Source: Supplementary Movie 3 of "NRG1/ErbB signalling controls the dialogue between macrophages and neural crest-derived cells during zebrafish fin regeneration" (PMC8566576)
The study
The authors amputate the caudal fin fold of 3-day-old zebrafish larvae, which regrows within about 3 days, and test how neural crest-derived cells and macrophages behave during regrowth. Some embryos are injected with a morpholino against foxd3, others with a control morpholino.

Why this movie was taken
This is the control-morpholino larva, filmed as the comparison for a foxd3 morphant shown in another movie. Green is foxd3:eGFP (neural crest-derived cells); red is mpeg1:mCherry (macrophages). The main text describes a line that also carries tnfa:eGFP (pro-inflammatory macrophages, red plus green), but the movie legend does not list it, so the meaning of yellow is unsure. Single panel, confocal maximum projections of the live, anaesthetised larva. The printed clock is time after amputation (h:min), 00:15 to 07:00. The legend says one stack every 15 min, but 82 frames over this span suggest about 5 min. Scale bar 50 µm. The cut edge is not labelled.

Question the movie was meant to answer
How do the number, position and shape of the red and green cells, and the contacts between them, behave over the hours after amputation in a control larva?

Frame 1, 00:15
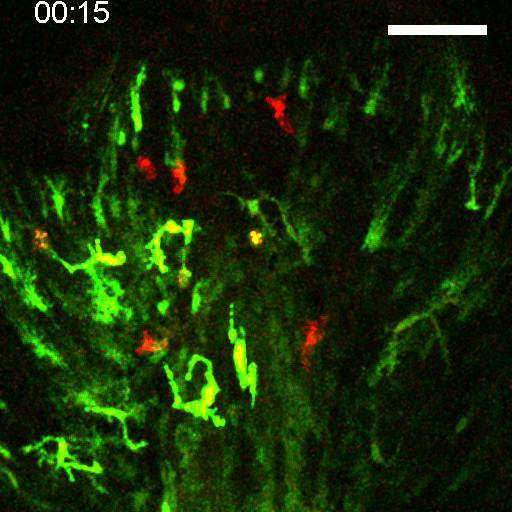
The larval caudal fin fold is two epidermal sheets around a thin matrix, stiffened by radiating collagenous fibres and populated by mesenchyme, nerves, pigment cells and patrolling macrophages. From other work, amputation releases damage signals that recruit leukocytes. TNFα from the early inflammatory macrophages directly primes blastema cells, and TNFα-negative macrophages peak later [PMC5596562]. This larva gives the control baseline for whether neural crest-derived cells and macrophages meet and influence each other when Foxd3 is intact.

At 15 minutes, the foxd3:eGFP population is already in place, so it was there before the cut. Some cells are stellate with arms tens of micrometres long, probably pigment-lineage or glial cells. Others are slender and fan outward, as if aligned with the fin fibres. Only about five clear mpeg1:mCherry macrophages are present, compact or short-armed and scattered: three lie toward the distal margin, which is probably the cut edge, and two deeper. There is no crowd at the wound yet.

One deep macrophage abuts eGFP signal, but a projection cannot prove contact. A few small, rounded bodies carry both signals. New wound-induced tnfa:eGFP would hardly have matured this soon, so engulfed eGFP material, pigment autofluorescence or overlap are likelier; the mixed signal in the brightest stellate cells may be bleed-through.

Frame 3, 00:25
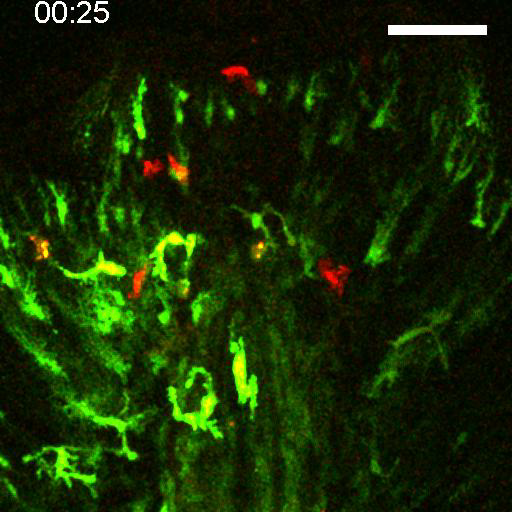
The macrophages respond first. Three of the five crawl distally, while the neural crest-derived network largely holds its place once a small shift of the whole fin is discounted. The most distal macrophage stretches and then flattens along the outer ends of the eGFP cells, and the two deep ones advance steadily. Each covers roughly 30–40 µm in 10 minutes, or 3–4 µm/min, a speed that fits leukocyte crawling. Signals from the damaged tissue probably guide them, though this movie cannot show which. In the same fin-fold injury, macrophage recruitment needs intracellular calcium release but not extracellular ATP, and reactive oxygen species are needed for activation rather than arrival [PMC8032883].

The deep macrophage that abutted eGFP signal has moved on and now sits between two stellate cells, while eGFP signal remains behind. That earlier association was therefore brief, or only overlap. Nearer the margin, two macrophages mostly linger, and one now overlaps an eGFP strand. Some stellate-cell arms shorten slightly, so these cells are remodelling locally rather than migrating. One dual-signal body changes outline, which favours a living cell, perhaps a macrophage carrying eGFP debris, over inert pigment.

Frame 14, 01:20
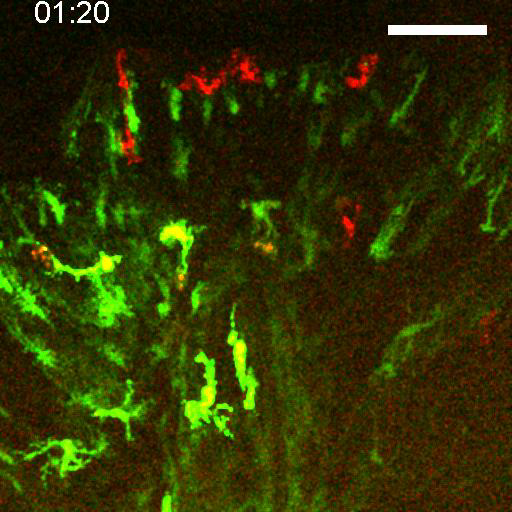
The macrophages have now completed a first wave of recruitment. All five early cells probably lie at or near the distal margin, though the trio on one flank crossed paths and cannot be told apart with certainty. The deep macrophage far from that trio covered about 100 µm in 45 minutes, then lingered at the margin, a switch from travel to stay that fits arrival at a wound signal. Macrophages of the trio overlapped one eGFP strand on and off until 00:55, drawing back from it around 00:40–00:45, before one joined another cell at the edge; two now stretch along a slender eGFP cell. Such cells may serve as tracks or contact partners, but a projection shows only overlap. Two further mpeg1:mCherry signals, one faint, appear deeper, so recruitment is probably continuing.

The neural crest-derived cells hold position but remodel: three stellate cells retract or fold their arms, opening their loops. Two do so with no typical macrophage alongside, suggesting that sustained contact is not required. The dual-signal bodies stay deep, unlike recruited macrophages.

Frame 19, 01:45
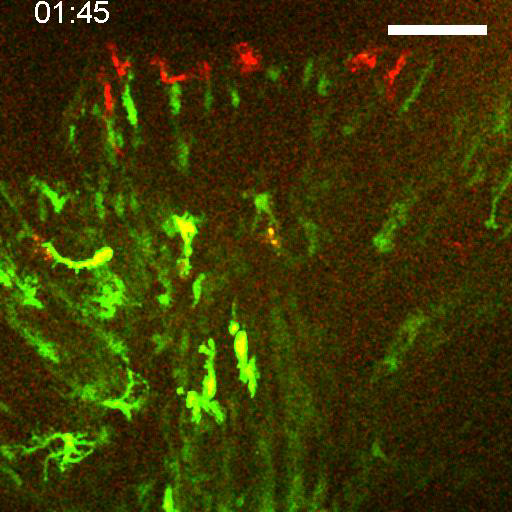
The second wave of macrophages now reaches the wound, which confirms that recruitment continues. The brighter late cell travels about 75 µm distally in 25 minutes and joins the macrophages at the probable cut edge. It pauses around 01:25–01:30, then makes its fastest run, roughly 7 µm/min, and slows near the margin. Such stop-and-go movement probably reflects intermittent polarisation toward a wound cue. The fainter cell also advances but is still deep.

Contact with neural crest-derived cells looks brief. The late macrophage meets the inner end of a slender eGFP cell for minutes, then settles nearby. Another leaves the slender cell it was stretched along, overlaps its neighbour and moves distally, while both eGFP cells stay in place. They may guide crawling, but they do not hold the macrophages.

The stellate cells both grow and retract arms: the bow-shaped cell withdraws a thin process it had briefly extended, while a deeper one raises fine curved arms, with no typical macrophage beside either. The dual-signal bodies remain deep.

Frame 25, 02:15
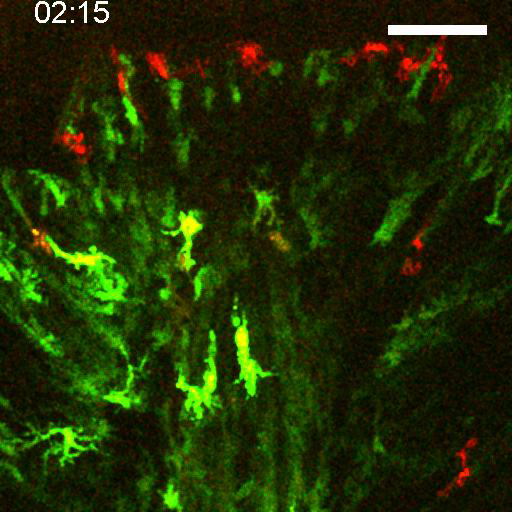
Recruitment continues, but arrival does not fix a macrophage at the wound. One mpeg1:mCherry cell on the flank leaves its slender eGFP cell and moves about 30 µm sideways and inward within 10 minutes. It then rounds up and stays near another eGFP fragment, perhaps searching locally or following a competing cue. Meanwhile, a deep macrophage, probably the faint late one, passes a eGFP cell and runs distally at about 5–6 µm/min, reaching the margin by 02:10. It and an earlier arrival now flank a slender eGFP cell. Another macrophage appears behind it, and a branched one enters from deeper tissue, so supply has not ended.

The neural crest-derived cells stay anchored but reshape. The bow-shaped cell's blunt end sprouts several arms from about 02:00, and a deep neighbour extends a side process. No typical macrophage touches either, so direct contact seems unnecessary. The dual-signal body at the bow's opposite end keeps changing its lobes without leaving, strengthening the case for a living, resident cell.

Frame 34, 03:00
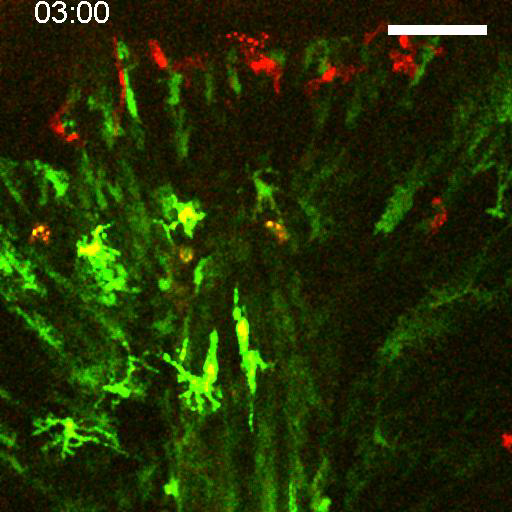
Macrophages are still streaming to the wound, and arrival leads to restless patrol at the margin. One deep macrophage runs distally past eGFP cells, covering about 45 µm between 02:30 and 02:35 (roughly 9 µm/min if it is the same cell, the fastest run so far). At the probable cut edge, a long-settled macrophage is replaced at 02:30 by a patch of mpeg1:mCherry puncta, and by 02:40 a compact macrophage lies against them. It may have fragmented and drawn a neighbour, or spread thinly and partly re-formed. The branched late cell probably follows the earlier recruit, and another appears deeper. The lateral macrophage that turned inward now curves around its eGFP fragment, suggesting prolonged contact or probing; engulfment is not shown.

The neural crest-derived cells work about tenfold slower. Two stellate cells retract arms, one by about 16 µm in 45 minutes, while the dual-signal bodies at their tips stay behind as separate, granular, rounded objects. They are therefore not parts of those arms, and may be debris-laden phagocytes or pigment cells. Meanwhile, the deep U-shaped cell and its spindle-shaped neighbour extend new processes without macrophage contact, so withdrawal is not a uniform response.

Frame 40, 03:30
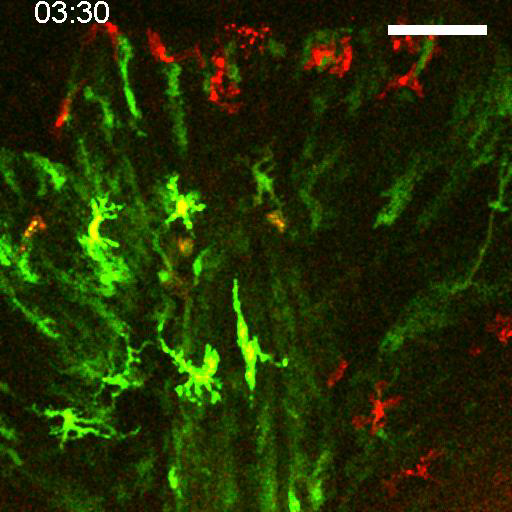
The macrophages keep arriving while those at the margin probe neighbouring eGFP cells. One deep macrophage travels distally past eGFP cells, turns sideways at about 7 µm/min, and probably joins a marginal group by 03:25. Behind it, three or four more spread through tissue that was nearly empty at 03:00; the leader advances about 3 µm/min, so recruitment is still active.

At the margin, the macrophage lying against the mpeg1:mCherry puncta reaches inward, then curls around a slender eGFP cell. The puncta stay where they appeared an hour earlier, so they were not shed as this cell left; they may be remnants of the earlier marginal macrophage or a thinly spread second cell. The lateral macrophage that curved around an eGFP fragment straightens, and the fragment is no longer distinct; uptake is possible, but so is displacement or overlap.

The neural crest-derived cells remain anchored. A stellate cell that had retracted sprouts branches, while the U-shaped and spindle cells each shorten one process and lengthen another without visible macrophage contact. Their arm loss is therefore reversible remodelling rather than progressive collapse.

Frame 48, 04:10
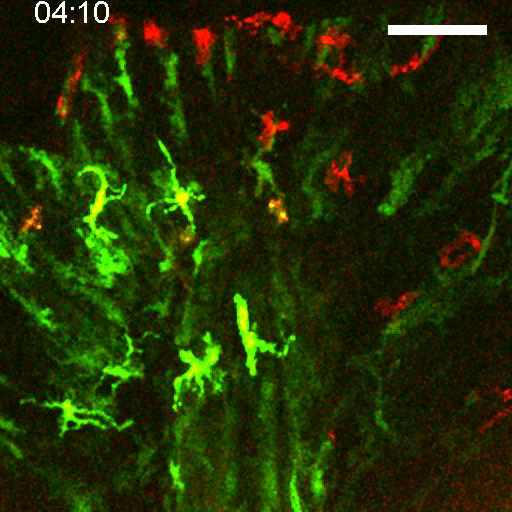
The second macrophage wave crosses the neural crest-derived territory, and the contacts remain transient. One recruit moves distally at about 3–5 µm/min, meets a dual-signal body at 03:55, overlaps its neighbouring stellate cell at 04:05, and has moved to that cell's distal arm by 04:10. Both stay in place, so the macrophage neither cleared the body nor displaced the cell. Another marginal macrophage makes a roughly 20 µm excursion inward, reaches the same cell's arm tip around 03:45, then returns to the probable cut edge, showing two-way patrol. That arm keeps lengthening, so a brief encounter does not force retraction.

Two deeper recruits lie along eGFP processes. One is ring-shaped, perhaps around a vacuole, though engulfment is not shown.

Without typical macrophages alongside, the bow-shaped cell replaces its short distal branches with a curved arm, and its thickest part shifts about 14 µm distally in 40 minutes, so this cell is relocating as well as remodelling. Its looped neighbour extends a long distal process. The U-shaped cell loses its long process, while the spindle cell shortens distally but extends sideways. This favours continual self-driven reshaping over macrophage-driven loss.

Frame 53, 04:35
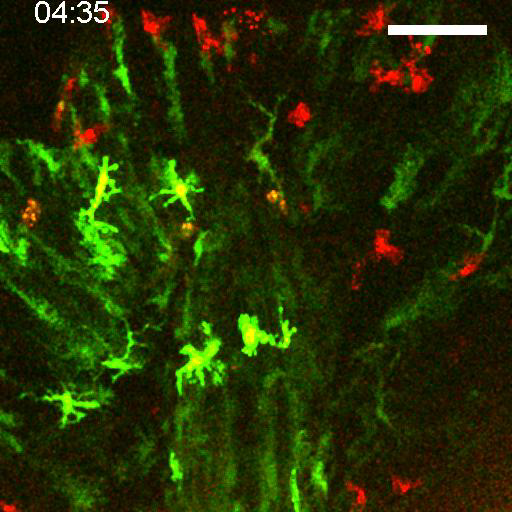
Macrophage traffic now runs in both directions and across the fin. The recruit on the stellate cell's distal arm probably sweeps sideways about 90 µm in 15 minutes (6 µm/min), then slows beside the flank macrophage. A marginal macrophage apparently takes its place, crawling inward, crossing the arm and rounding up beyond it, while the old patch of puncta stays at the edge. The arm keeps its fork through both visits. Another recruit joins the marginal group, and new ones enter from deeper tissue.

The ring-shaped macrophage opens by 04:15, stretches along an eGFP process, bends into a much wider arc at 04:25–04:30 and compacts by 04:35. Such quick opening and re-curling suggests a curled cell rather than one around a vacuole. A different recruit touches a plump eGFP cell's inner end only briefly.

Several neural crest-derived cells retract: the bow-shaped cell loses its curved arm, its looped neighbour's long process shortens, and the spindle cell's body contracts about 10 µm lengthwise as its mass shifts toward its side arm. Macrophages pass near the neighbour and a shortening deep cell, so local influence is possible, but the spindle cell contracts with no macrophage obviously alongside.

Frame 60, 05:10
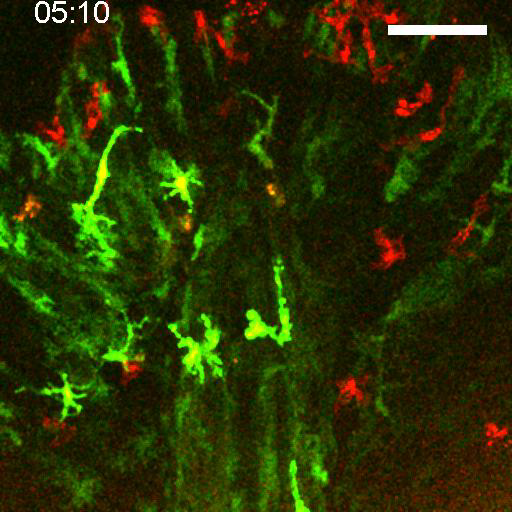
Macrophages are now gathering into a branched group at one part of the probable cut edge, while fresh ones enter from deeper tissue. The rounded macrophage beyond the forked arm probably rejoins this group by 04:40, another inward excursion followed by return. A recruit reaches the plump eGFP cell's inner end by 04:45, and mpeg1:mCherry signal overlaps that cell at 04:50–04:55 but has cleared it by 05:00. The eGFP cell keeps its place and shape, so this looks like passage over or under it, not engulfment.

Two neural crest-derived cells regrow arms. The deep spindle cell, its mass now drawn into its side arm and bent into an L, extends that arm distally by about 24 µm from 04:40, fastest up to 04:55 (roughly 1.1 µm/min), with no macrophage alongside. The bow-shaped cell also rebuilds a long distal arm, but beside a flank macrophage, which runs along it at 05:00–05:05 and then leaves. The arm persists and bends sideways. Its looped neighbour, in contrast, stays a compact star. Protrusion therefore does not need macrophage contact, although contact could still steer it. Another macrophage has just reached a deep stellate cell.

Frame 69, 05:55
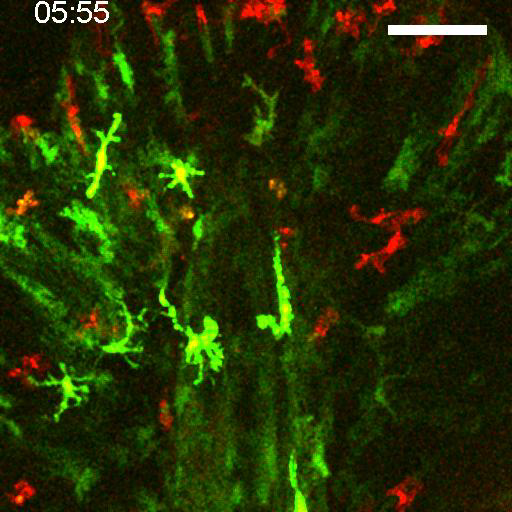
The macrophage group at the probable cut edge loosens into separate clusters, while deeper recruits keep arriving, bringing the field to about twenty. One leaves the margin, crawls inward and overlaps the forked-arm cell's distal branches at 05:50. The macrophage at the deep stellate cell leaves within about 10 minutes and crawls distally, covering roughly 85 µm at 2 µm/min. Macrophages overlap the plump eGFP cell repeatedly from 05:30 to 05:45, then separate; the eGFP cell persists, so uptake is again unsupported.

The bow-shaped cell first stretches its bent arm into a long, thin distal extension by 05:25. It then loses that tip while a flank macrophage overlaps it at 05:30–05:40, so contact-linked withdrawal is plausible. Meanwhile its thickest part moves about 14 µm distally and by 05:40 it separates from the broad, dimmer eGFP mass at its inner end, a second cell that was distinguishable there from the start. The forked-arm cell also shifts distally, away from its dual-signal body.

The spindle cell lengthens its distal arm about 7 µm before a macrophage reaches the tip, while its blunt side shrinks. The U-shaped cell extends its long process roughly 17 µm as the travelling macrophage passes nearby. Macrophage proximity thus accompanies both growth and retraction.

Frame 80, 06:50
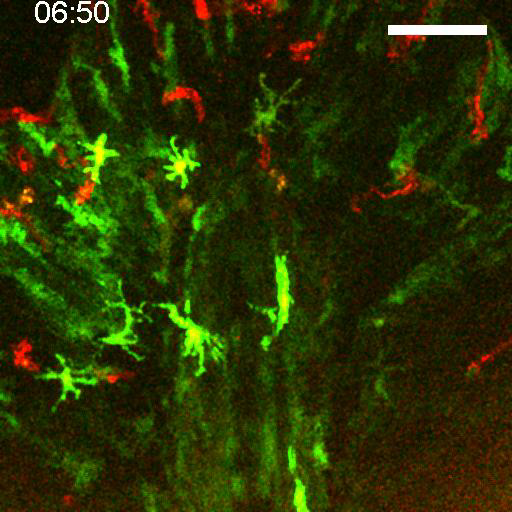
Macrophages now patrol and revisit the same cells as much as they arrive. One leaves the spindle cell's tip and touches a dual-signal body by 06:00, and a macrophage overlaps the forked-arm stellate cell at 06:30. That visitor most likely leaves toward the opposite flank by 06:35, ending curled distal to the bow-shaped cell's looped neighbour, while a deeper recruit takes its place by the body and is stretched between body and cell at 06:50; the crossing tracks are not certain. Despite some 50 minutes of visits, the body is not cleared and the cell remains, spreading more radiating arms afterward. Contact might stimulate this branching, but earlier arms grew without it.

Elsewhere, a large branched macrophage resolves into two cells. Few deep recruits remain, so supply may be easing.

The bow-shaped cell shortens from about 45 to 24 µm, roughly half by 06:20 and the rest after 06:35, with macrophages alongside or at its inner end in both phases, so contact-linked retraction is plausible. But the spindle cell withdraws its distal arm about 12 µm gradually after its visitor left, thinning its blunt side into fine branches, and the U-shaped cell pulls back its long process without an obvious partner. Local remodelling still explains both.

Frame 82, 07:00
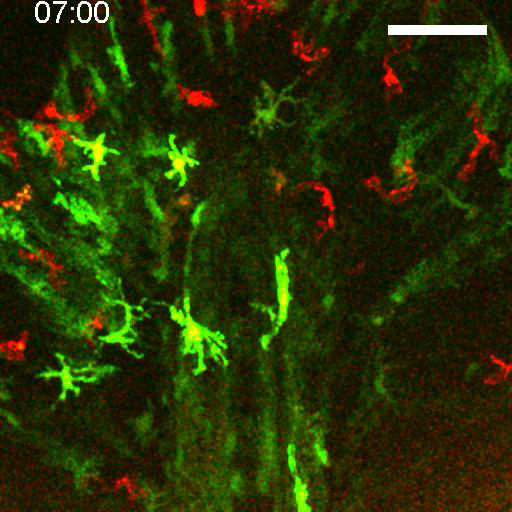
The macrophages end the movie still patrolling. The one stretched between the forked-arm stellate cell and the dual-signal body probably swings sideways about 35 µm by 06:55 (7 µm/min), then curls in open tissue, leaving both in place. The one at the inner end of the bow-shaped cell also departs, and a branched macrophage now meets that cell's lateral arm. The bow-shaped cell stays near 24 µm; a halt after release fits contact-linked retraction, but 10 minutes is too short to decide.

A deeper macrophage leaves a stellate cell's arm tip, and the arm persists. Another recruit emerges deep in the fin, weakening my suggestion that supply was easing. Meanwhile, the spindle cell keeps its side arm almost unchanged.

Across seven hours, macrophages rise from five to about twenty around 05:55, with some fifteen to eighteen in view now. Many neural crest-derived cells keep their place and remodel, but the bow-shaped, spindle and forked-arm cells have each shifted by roughly 15–20 µm. Repeated brief encounters could carry signals between them, but the movie cannot show signalling or its effect on regrowth.

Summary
After fin amputation, macrophages crawl to the wound and then patrol, while resident neural crest-derived cells reshape slowly. At 00:15, about five macrophages are scattered through an established foxd3:eGFP network. By 01:20 the early cells lie at or near the probable cut edge, and a second wave follows by 01:45, with recruits crossing deep tissue at 03:30. From 04:10, traffic runs inward and sideways as well as distally. A branched marginal group at 05:10 has loosened by 05:55, when about twenty macrophages are in view; some fifteen to eighteen are spread through the fin at 07:00. Typical runs are 2–7 µm/min, probably guided by wound signals; in this injury other work finds that macrophage recruitment needs calcium release but not extracellular ATP [PMC8032883].

The neural crest-derived cells repeatedly extend and retract arms, with and without visible macrophage contact. Many keep their place relative to neighbours, but a few cell bodies relocate slowly. Regrowth itself is not shown.

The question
Partly answered. Macrophages rise from about five (00:15) to about twenty (05:55) and then level off, gather distally (01:45), then spread (05:10, 07:00), alternating between compact, stretched and branched shapes. Neural crest-derived cells show no clear rise in number; they lose arms by 01:45, rebranch by 03:30 and keep remodelling. Macrophage encounters last from minutes to nearly an hour of repeated visits and usually leave the eGFP cell present; arms grow or shrink either way. Projections cannot prove contact, and the fin's roughly 30 µm distal drift carries the margin toward the field's edge, which affects counts. The foxd3 morphant movie spans only 01:10–02:35 and shows about one macrophage at the distal end, against five to eight near the margin here at similar times, but with one larva each and different framing and brightness this cannot establish Foxd3's role.

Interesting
1. Some neural crest-derived cells relocate. The bow-shaped flank cell moves its body about 20 µm distally relative to its looped neighbour, in two steps (03:00–04:20 and 05:10–05:45), following its own leading arm. The spindle cell draws its mass into a side arm and ends about 20 µm away. The forked-arm cell's distance from its dual-signal body grows from about 16 to 35 µm, mostly between 05:10 and 06:00. The flank tissue itself stretches by up to about 10 µm, so exact distances are uncertain. This could be slow migration toward the wound; moderately sure. Nuclear labels, three-dimensional tracking and uncut fins would test it.

2. The dual-signal bodies change outline but persist for seven hours, even when macrophages visit. They may be pigment cells or debris-laden resident phagocytes. Their persistence is clear; their identity is not. Spectral imaging, brightfield and single-reporter larvae would help.

3. A settled marginal macrophage is replaced by mpeg1:mCherry puncta at 02:30, and the puncta remain in the same place at 05:10 although other macrophages visit. They could be fragments of a macrophage that broke up, or a thinly spread cell; low confidence. Membrane, nuclear and cell-death reporters with faster imaging would separate these.

